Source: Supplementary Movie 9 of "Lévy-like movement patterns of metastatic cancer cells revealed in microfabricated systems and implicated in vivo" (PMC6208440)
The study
The authors film cancer cells of differing metastatic potential migrating on narrow adhesive lines that confine them to essentially one-dimensional movement, analyse their trajectories statistically, and test how inhibiting actin regulators affects migration.

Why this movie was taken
It belongs to the inhibitor experiments. It shows human MDA-MB-231 breast cancer cells, a highly invasive line, treated with CK666, a small-molecule inhibitor of the Arp2/3 complex, which polymerises branched actin networks at the cell front. The main experiments used 40 µM; the dose in this movie is not stated. The view is a single greyscale panel, apparently label-free phase contrast (10× objective), with no fluorescent marker described. The horizontal band is the transparent, laminin- or laminin-5-coated glass track, 20 µm wide; the dark areas above and below are gold coated to resist cell adhesion. One cell is visible on the track in the first and last frames. Frames are 3 min apart, for 16 h. No clock or scale bar is visible in those frames.

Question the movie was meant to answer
How does a cell move along the track, and how do its shape and direction of travel behave over time, when Arp2/3 is inhibited?

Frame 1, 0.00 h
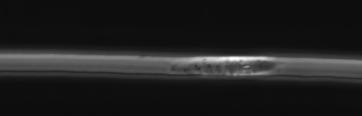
A single MDA-MB-231 cell lies stretched along its laminin strip, held there because its integrins can grip the coated glass but not the gold on either side. This leaves it only two ways to go, so its front–rear polarity becomes a choice between two ends. Normally, Rac-driven Arp2/3 branches actin at one end and pushes out a flat lamellipodium, new adhesions anchor it, and myosin II contraction pulls the nucleus and rear along. CK666 holds Arp2/3 inactive, so the movie asks what remains: whether formin-built linear actin, contractility or blebbing can still extend an end, and whether one end can stay in charge long enough for persistent travel.

At this moment the cell is well spread and fills the strip's width, extending about 90 µm if the strip is taken as 20 µm wide. Inhibition has therefore not abolished adhesion or elongation, though when the drug was added is not stated. Dark granules, probably vesicles and mitochondria, crowd the body and reach into one thinner, tapering end; the other end is more compact. A bright oval nearer the compact end is probably a refractile vacuole, since nucleoli usually look dark in phase contrast, so the nucleus cannot be placed. No broad fan-shaped lamellipodium is evident, but thin ones could escape detection here. The asymmetry hints at polarity, but one frame cannot tell front from rear.

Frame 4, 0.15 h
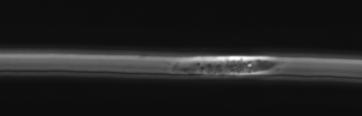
Over these nine minutes the cell stays in place: neither end advances or retracts beyond frame-to-frame variation, so neither has taken charge as the front. The cell remains stretched, so its adhesions are probably balancing myosin-driven tension along its length. With Arp2/3 inhibited, weak protrusion at both ends could explain the stall, but uninhibited cells also pause, and this interval is too short to tell.

The interior is still active. Granules in the body shift modestly, as expected from transport along microtubules and jostling by the contractile cortex. The refractile body near the compact end changes from one frame to the next: an oval at first, a dim ring at 0.05 h, then a small, intense spot at 0.10–0.15 h. Alternation within three minutes suits a vacuole tumbling or bobbing through focus better than one changing size.

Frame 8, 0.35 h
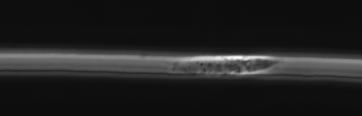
The cell remains stalled: over these twelve minutes both ends hold their positions on the laminin, with no steady extension or retraction, so neither has become a working front. The stall now totals 21 minutes. The cell keeps its length and its tapered-versus-compact asymmetry, so its adhesions are probably still bearing the myosin tension without slipping. An uneven shape evidently does not guarantee movement: with Arp2/3 inhibited, protrusion may be too weak to break the balance, although an ordinary pause would look the same.

The clearest change is internal. The bright spot near the compact end persists to 0.25 h, dims by 0.30 h and is no longer distinct at 0.35 h, while neighbouring granules rearrange slightly. Such quick loss supports a vesicle or other small refractile body over a nucleolus. It may have shrunk, fused with another compartment or moved out of focus; phase contrast cannot separate these, and nothing links its loss to CK666.

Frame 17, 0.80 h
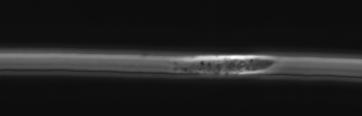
The cell is still stalled, now for about 48 minutes, and neither end has extended into new territory. The granular, thinner end holds its place, while the compact end loses its fine point and becomes blunter, drawing back by perhaps a few micrometres, mostly between 0.70 and 0.80 h. Myosin tension may have pulled in a weakly anchored tip, or a thin protrusion there may have failed to renew itself, as could happen with Arp2/3 inhibited. The change is small and the opposite end has not advanced, so this is a local adjustment of the edge rather than a choice of direction.

The refractile body near the compact end brightens again by 0.40 h with a ring-like outline, then fades once more by 0.80 h. My suggestion that it might have shrunk away or fused now looks less likely: it is probably a persistent vacuole or large vesicle drifting through focus. Nearby granules also shift, so intracellular movement continues without whole-cell migration.

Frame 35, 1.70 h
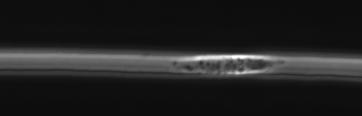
The cell begins to probe from its compact end, but still does not travel. The end that had blunted by 0.80 h sharpens by 1.10 h and sends a thin process along the laminin by about 1.25 h. The process then darkens steadily, reaching its strongest contrast so far by about 1.70 h, when its small dark tip lies roughly 7 µm beyond the former edge. Growing contrast at a nearly fixed reach suggests the tip is gathering material or lifting slightly, and has stopped running forward. At this stage it is narrow, only a few micrometres across, which suits a protrusion built from bundled linear actin, perhaps by formins or Ena/VASP, which CK666 does not target directly. No label shows this, and residual branched actin is possible.

The body does not follow the process, and the opposite, granular end stays within a micrometre or two of its old position, so the rear has not released. The probe has therefore not become a working front. Meanwhile the cell takes on a more symmetrical spindle shape, with brighter edges along the granular half, suggesting modest thickening there, perhaps through contraction.

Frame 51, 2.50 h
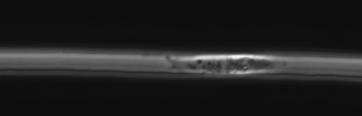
The cell now has protrusions at both ends, still without choosing a direction, and both are widening across the strip. The granular end, almost fixed until about 2.25 h, changes abruptly between 2.35 and 2.50 h: its leading edge splays into two dark points, one near each border of the laminin, and the farther one lies about 4 µm beyond the old edge. The points are joined by a pale zone and together take in more than half the strip's width. That suggests a thin, flat sheet held at its corners, although two separate narrow processes would look similar. The bright edges there have also receded toward the body, fitting a flattened end. Arp2/3-independent actin or incomplete inhibition could build such a sheet.

The opposite probe gains only 2–3 µm. Its dark tip strengthens and broadens to about 5 µm around 2.15–2.35 h, then fades somewhat, so it has neither advanced far nor retracted. The main body stays put. Opposing anchored ends probably keep the tension balanced, giving activity without net travel. A ring-like refractile body is again distinct in the compact half by 2.35 h, consistent with a vacuole drifting through focus.

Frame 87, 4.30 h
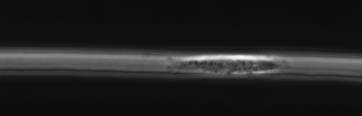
The cell has now gone more than four hours without travelling, yet it carries a thin protrusion at each end. At the compact end, the narrow tip has become by 2.80 h a dark, slightly curved rim lying across the strip for about 8 µm, with a pale zone between it and the body. At the granular end, two dark points near the strip's borders persist, fading somewhat by 4.30 h. Such rims most likely mark the edges of thin, flat lamellae. In the study's movie of an untreated cell of this line, a much darker rim of this kind spans the strip ahead of the body and keeps advancing. Here both rims stay within 2–3 µm of their places. The defect under CK666 may thus lie in pushing a sheet forward or choosing between two, although MDA-MB-231 cells on adhesive lanes also enter stationary spread states without this drug (PMC11062138).

The dense body shifts only a few micrometres toward the compact end, mostly after 3.70 h. This could be early polarisation or just contents redistributing under contraction. Granules spread more evenly and the pale band between the halves fades, so the cell looks less asymmetric inside. The refractile ring enlarges at 2.80 h, is lost by 3.40 h, and a bright spot returns at 4.00–4.30 h, possibly the same vacuole.

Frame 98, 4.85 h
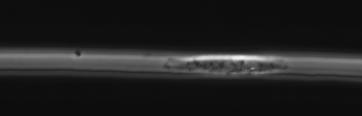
The cell stretches out again but does not move off. The granular end re-extends at one corner: the lower of its two strands darkens and thickens from about 4.50 h, and its tip creeps about 3 µm farther along the laminin by 4.85 h. The curved rim at the compact end holds within a micrometre or two, so the cell lengthens slightly without shifting its middle.

Dark granules now reach farther into both tapers, and the bright lower edge near the compact end dims. Both suggest that cytoplasm is flowing into the ends and that they are flattening. This weakens my suggestion of early polarisation toward the compact end, because the opposite end is the one gaining ground. It also shows that the granular end is still live and can renew its edge locally.

The slow advance shows that some extension remains possible under CK666, perhaps through formin-built actin or residual Arp2/3 activity, but it has not yet made a lasting front. The refractile spot persists throughout, supporting a stable vacuole.

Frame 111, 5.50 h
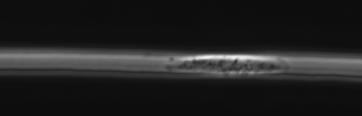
The cell's brief stretching stops without producing a front, so the stall now reaches 5.5 hours. The granular end halts its creep and its outermost point stays within a micrometre or two of its 4.85 h position. From about 5.05 h its two corners again show as separate dark points, one toward each border of the strip. The compact end's rim also holds but looks fainter by 5.50 h, when it slants across more of the strip. Both ends thus keep thin, spread edges that do not advance, and their adhesions probably still balance the tension. Weak branched-actin growth under CK666 could explain why neither edge pushes on, though this cell alone cannot show it.

Cytoplasm may be settling back behind the granular edge: the upper margin there brightens along roughly 15 µm of the granular half, suggesting the cell is thicker there, which weakens my inference that this end was steadily flattening. The refractile spot dims after 4.95 h and is no longer distinct by 5.40–5.50 h, again compatible with a vacuole leaving focus, while nearby granules rearrange.

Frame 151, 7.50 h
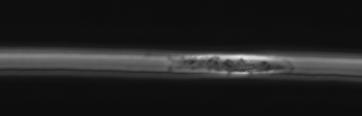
The cell redistributes its mass toward the compact end while both ends stay anchored, so it leans in one direction without yet travelling. The thickest region, marked by the bright upper margin, holds until about 6.50 h, then recedes from the granular half and recentres roughly 10 µm closer to the compact end by 7.50 h. A bright lower margin strengthens there too, from about 6.85 h. Contraction, perhaps with nuclear movement, could be pushing the contents that way as the granular half flattens. This reverses the thickening at the granular end noted at 5.50 h.

The compact end gains about 4 µm, mostly after 6.00 h, and its rim is now broad, spanning much of the strip by 6.00–6.50 h. The granular end's edge, marked at both borders of the strip, does not retract, so the rear has not released. The cell is now about 105 µm long, some 15 µm longer than at the start. It can therefore spread and hold wide, thin ends under CK666. What it lacks is a fast-advancing front and a release at the other end. Internal polarisation is possible but has not become migration. Granules also gather into coarser clusters, showing continued internal transport.

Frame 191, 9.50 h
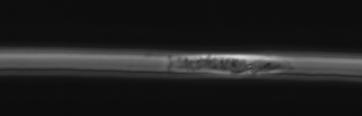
The cell turns some activity sideways while staying anchored at both ends, so the stall now reaches 9.5 hours. A dark bulge appears at the lower flank of the compact half by about 8.45 h and stands about 2–3 µm beyond the margin at 8.85 h. It is largely drawn back by 9.15 h, leaving a broader swelling. Contractile pressure could have formed a bleb there, or the cell may have made a small lateral protrusion toward the poorly adhesive border. A single bleb usually lasts only minutes, so repeated blebs or a slower protrusion fit better. Either way, it gives no travel along the track.

At the granular end the two dark points join, from about 8 h, into a continuous, inward-curved line across most of the strip. A thin edge pulled taut between two corner adhesions would look like this. The compact end's rim holds its place but narrows to one side of the strip.

The cell's contents shear: granules in its middle and compact half creep about 4–7 µm toward the compact end, while some near the lower flank drift the other way, and a paler gap with small refractile bodies opens between them and the compact taper. The interior thus still leans toward the compact end, but neither end advances or releases.

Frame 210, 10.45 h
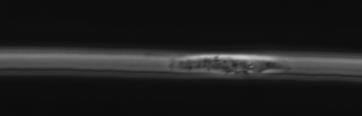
The cell gathers its contents into a thicker, more compact spindle while its thin ends stay tethered, so the stall passes ten hours. The bright upper margin extends roughly 10 µm toward the granular end, mostly between 10.00 and 10.45 h, suggesting that this half is rounding up again after its earlier flattening. The dense granules begin to draw back slightly from the edge at that end, which remains a dark, inward-curved line across most of the strip and holds its place within a micrometre or two. The compact end's rim thins and starts to slip back by only a few micrometres. Modest myosin-driven contraction between anchored ends would explain this; weak protrusion under CK666 may let it go unopposed, though spreading could also simply be fluctuating.

The pale gap in the compact half largely fills with granules by 10.15 h, evidence of mixing more than lasting internal polarity. A refractile body is distinct there again at 10.45 h. The smooth swelling on the lower flank breaks into a finer, uneven outline after about 10.15 h, perhaps from small surface protrusions or granules reaching the edge, but it does not grow outward.

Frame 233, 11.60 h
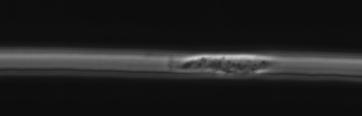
The cell breaks its long tug-of-war unevenly: the compact end loses its hold and draws inward while the granular end stays tethered. The compact end's thin lamella goes first, its rim no longer distinct by about 10.85 h. The granule-filled edge behind it then recedes roughly 6–9 µm by 11.60 h, leaving a blunter end. Myosin-driven contraction probably pulled in cytoplasm after adhesions there weakened, and without vigorous Arp2/3-driven growth the lost sheet may not be replaced. The bright margins around the shortened body fit a thicker, rounder cell, extending the gathering begun by 10.45 h.

This could be rear release, making the compact end a provisional rear. However, the granular end's curved edge, still spanning most of the strip, stays within about 2 µm of its place, and the granular body behind it does not advance, so this is shortening more than migration. The retraction also argues against internal polarisation toward the compact end.

The refractile body fades after 10.45 h, and the uneven lower flank becomes smoother by 11.60 h, so neither the earlier swelling nor its ragged edge became a lasting protrusion.

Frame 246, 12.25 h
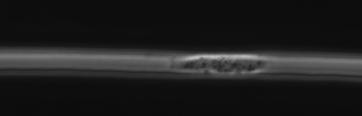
The cell keeps reeling in its compact end while the granular end stays tethered, so it grows shorter without moving off. The compact end recedes about another 5 µm, at a fairly steady pace, and the bright lower margin beside it moves inward by a similar amount. This slow, steady retreat does not look like the snap of a suddenly released tether. More likely, myosin tension is drawing the end in as adhesions disassemble piecemeal, and no new protrusion replaces the lost ground, as might be expected with Arp2/3 inhibited.

The continued retreat strengthens the reading of this end as a provisional rear. A migrating cell would also need a front. The granular end still has its thin curved edge across the strip, but that edge does not extend, and the dense body behind it holds its place. Granules in the compact half begin to drift a micrometre or two toward the granular end, so the cell's middle shifts mainly because one side shortens. Granules gather into coarser clusters across a more even, compact body, consistent with contents being packed together by contraction.

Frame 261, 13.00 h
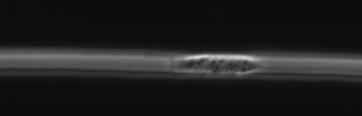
The cell continues its slow contraction from the compact end, and its contents are starting to follow toward the granular end. The compact end recedes about another 7 µm at a fairly even pace, roughly 8–10 µm per hour, and the bright margins curve in around a blunter tip. This supports gradual adhesion turnover under myosin tension over sudden detachment, and strengthens that end's role as a provisional rear.

At the granular end, the thin curved edge stays anchored without extending and looks fainter. The dense body behind it edges only 1–2 µm closer by 13.00 h, but granules through the middle and compact half move about 2–5 µm that way. Contraction may be squeezing cytoplasm forward, or pulling the body toward its remaining anchor; neither requires Arp2/3-driven protrusion. Without a new leading edge, this remains mainly one-sided shortening, and the small shift could still reverse as earlier ones did.

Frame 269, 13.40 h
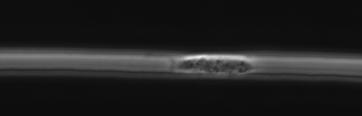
The cell keeps drawing in its compact end, whose edge recedes about another 4 µm and comes to rest by about 13.40 h. The retreat shows no snap, so piecemeal loss of adhesions under myosin tension still fits best. The dense body is now only about 60 µm long, against roughly 90 µm for the whole cell at the start. Its bright upper margin shortens with it, and granules pack evenly across it, as expected if the cell is thickening as it gathers in.

At the granular end, the thin curved edge is still there, faint, without extending, while the body behind it holds its ground. Granules in the middle and compact half drift a further 2–3 µm toward that end. The small shift has therefore not reversed, favouring the idea that contents are being pulled or squeezed toward the remaining anchor. The cell now has a plausible rear, but still no advancing front. Contraction alone can explain this, and weak protrusion under CK666 may be why nothing advances.

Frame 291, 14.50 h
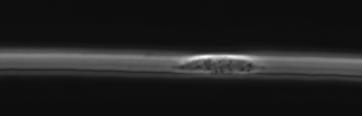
The cell stops contracting and swaps the behaviour of its ends: the granular end lets go of its long-held thin lamella, and the compact end starts to protrude. The granular end's curved edge, present across the strip for some 11 hours, fades between 13.40 and 13.75 h and is not rebuilt. From about 13.95 h that end draws into a low, pointed taper close to one border of the strip, still reaching about to where the old edge had been. Adhesions at the lamella's corners probably turned over until only one line of attachment was left.

The compact end holds within a micrometre or two until about 14.30 h. By 14.50 h its dense edge has moved out slightly, and a thin, faint process reaches roughly 5–7 µm beyond it. My provisional rear therefore now looks wrong: that end can still protrude. This process is narrow, which suits linear actin bundles or residual Arp2/3 activity. Meanwhile granules drift about 1–4 µm, and the thick part of the cell about 5 µm, toward the compact end, reversing the earlier drift. Loss of hold at one end and probing at the other look like a weak switch of direction, although the taper still tethers the granular side. Small dark projections on the lower flank by 14.50 h may be short protrusions.

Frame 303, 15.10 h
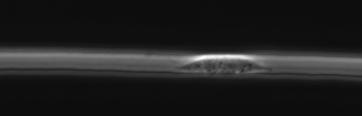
The cell turns its compact-end probe into a sturdier extension and its contents creep after it. The thin process there lengthens about 5 µm along the laminin by 14.80 h, ending in a dark tip, then largely stalls. Granule-filled cytoplasm follows, its edge advancing about 4 µm to form a taper by 14.80–14.90 h. A narrow probe anchoring first and cytoplasm filling in behind it fits linear actin bundles or residual Arp2/3 activity more than a broad branched-actin front. It also further weakens my earlier reading of this end as a rear.

The granular end now behaves a little like a rear: its taper draws in about 4–5 µm by 14.80–14.90 h as the other end grows, then recovers part of that by 15.10 h, while the thick part behind it continues to recede and the taper stays thin. The two ends may compete through shared tension. Granules through most of the body move another 1–2 µm toward the compact end, so the slow drift that began around 13.4 h continues, although the granular tether has not released. The lower-flank projections have smoothed away by 14.70 h, proving transient.

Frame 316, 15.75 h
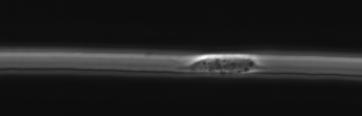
The cell contracts again, and this time most of the lost ground is at the granular end, so its body edges toward the compact end. Thin processes still reach out from both ends at 15.40 h. The granular taper then fades, and the dense edge there draws in about 7 µm, mostly between 15.40 and 15.75 h. The compact end's taper blunts, but its granule-filled edge gives up only about 2 µm and a faint strand persists beyond it. The body is left about 55 µm long. Myosin tension pulling on the weaker-held end would explain this unequal retraction, which resembles partial rear release more than symmetrical shortening. Granules inside move another 2–3 µm the same way.

A pale gap opens behind the granular taper around 15.40 h and fills with granules by 15.75 h, suggesting that cytoplasm is being drawn out of the taper and mixed into the body. The compact end's sturdier extension noted at 15.10 h has not grown into a broad front, so the drift remains slow, a few micrometres per hour. That fits weak protrusion under Arp2/3 inhibition, but one cell without a control cannot establish the cause.

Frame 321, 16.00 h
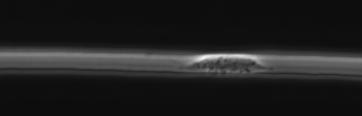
The cell begins probing again from its compact end, finishing the movie without a mature front. That end, blunt at 15.75 h, slopes into a taper from about 15.90 h, its granule-filled edge advancing a couple of micrometres. By 16.00 h a thin process with a small dark tip reaches roughly 10 µm or more beyond it along the laminin, longer than the faint strand already there at 15.75 h. The bright lower margin at this end breaks up as it tapers, suggesting local flattening. The granular end holds the position to which it had withdrawn and does not re-extend, so the cell lengthens on one side only.

This narrow process again suits bundled linear actin or residual Arp2/3 activity. Since about 13.4 h the cell's contents have crept some 5–10 µm toward the compact end, after moving a similar distance the opposite way while that end was retracting. Over 16 hours, then, the cell kept adhesion, contraction and protrusion, but shuttled over short distances and never coupled a fast, lasting front to a fully released rear. That fits a need for branched actin in persistent travel, though one cell without an untreated comparison cannot prove it.

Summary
On a narrow laminin line, a cell travels only if one end keeps protruding and anchoring while myosin tension releases the other. Arp2/3 normally supplies the branched actin for a broad front. Under CK666, this MDA-MB-231 cell stayed attached and active but never sustained such a pairing. It began about 90 µm long (0 h) and sent out thin protrusions from both ends (1.25–2.50 h). These spread across much of the strip, probably as thin lamellae with dark rims, and then hardly advanced for hours, with the cell reaching about 105 µm by 7.50 h. Its contents crept toward the compact end, and a flank bulge came and went (8.45–9.15 h). From about 10.85 h the compact end lost its lamella and drew in slowly, leaving a dense body of about 60 µm by 13.40 h, and contents drifted toward the granular end. The granular end then lost its own lamella (13.40–13.75 h), the compact end probed again (14.50–15.10 h and 16.00 h), the granular end withdrew (15.40–15.75 h), and the contents crept back. Linear actin or residual Arp2/3 activity probably built the protrusions; myosin probably drove the shortening.

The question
The movie answers the descriptive question for this one cell: it shuttled over short distances and did not travel. Its middle moved by roughly 15 µm toward the granular end (11.00–13.40 h), then back by roughly 10 µm (13.40–16.00 h), finishing close to where it began. Direction therefore reversed, slowly and without persistence. The untreated cell in the study's first movie advanced by hundreds of micrometres in 13 h, nearly always one way, behind a dark rim spanning the strip. Here similar but fainter rims sat at both ends and stayed put. Shape changed from a long, two-ended spindle (0–9.50 h) to a shorter, thicker body (13.00 h), which then tapered and blunted repeatedly. Whether Arp2/3 inhibition caused this is answered only partly. In fibroblasts, losing Arp3 leaves speed largely intact but impairs keeping a direction (PMC7882613), which fits. However, MDA-MB-231 cells on lanes also enter stationary spread states spontaneously (PMC11062138), and this is one cell at an unstated dose.

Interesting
First, the cell kept broad, thin edges at both ends for hours despite CK666 (2.80–10.45 h). Formins could help build them, or inhibition could be incomplete: in vitro, CK666 fails to block Arp2/3 complexes containing ArpC1B (PMC11316031). I am confident of the dark rims, fairly confident that they edge thin sheets, and unsure of their origin. Live actin and Arp2/3 imaging, with CK689 as inactive control and added formin inhibition, would test this.

Second, the granular end's edge curved inward across the strip between two apparent corner anchors from about 8 h, held until 13.40 h, and vanished just as the contents reversed direction. Adhesion loss there may have let the body go, or the timing may be coincidence. Paxillin imaging with traction measurements, or cutting one corner by laser, would test it.

Third, the cell became shorter and apparently thicker late on. Contraction, gradual loss of adhesion, drug stress or preparation for division could explain this; no division occurred. I am fairly sure of the shortening, unsure of the reason. Myosin inhibition, drug washout and cell-cycle or viability reporters would separate these.

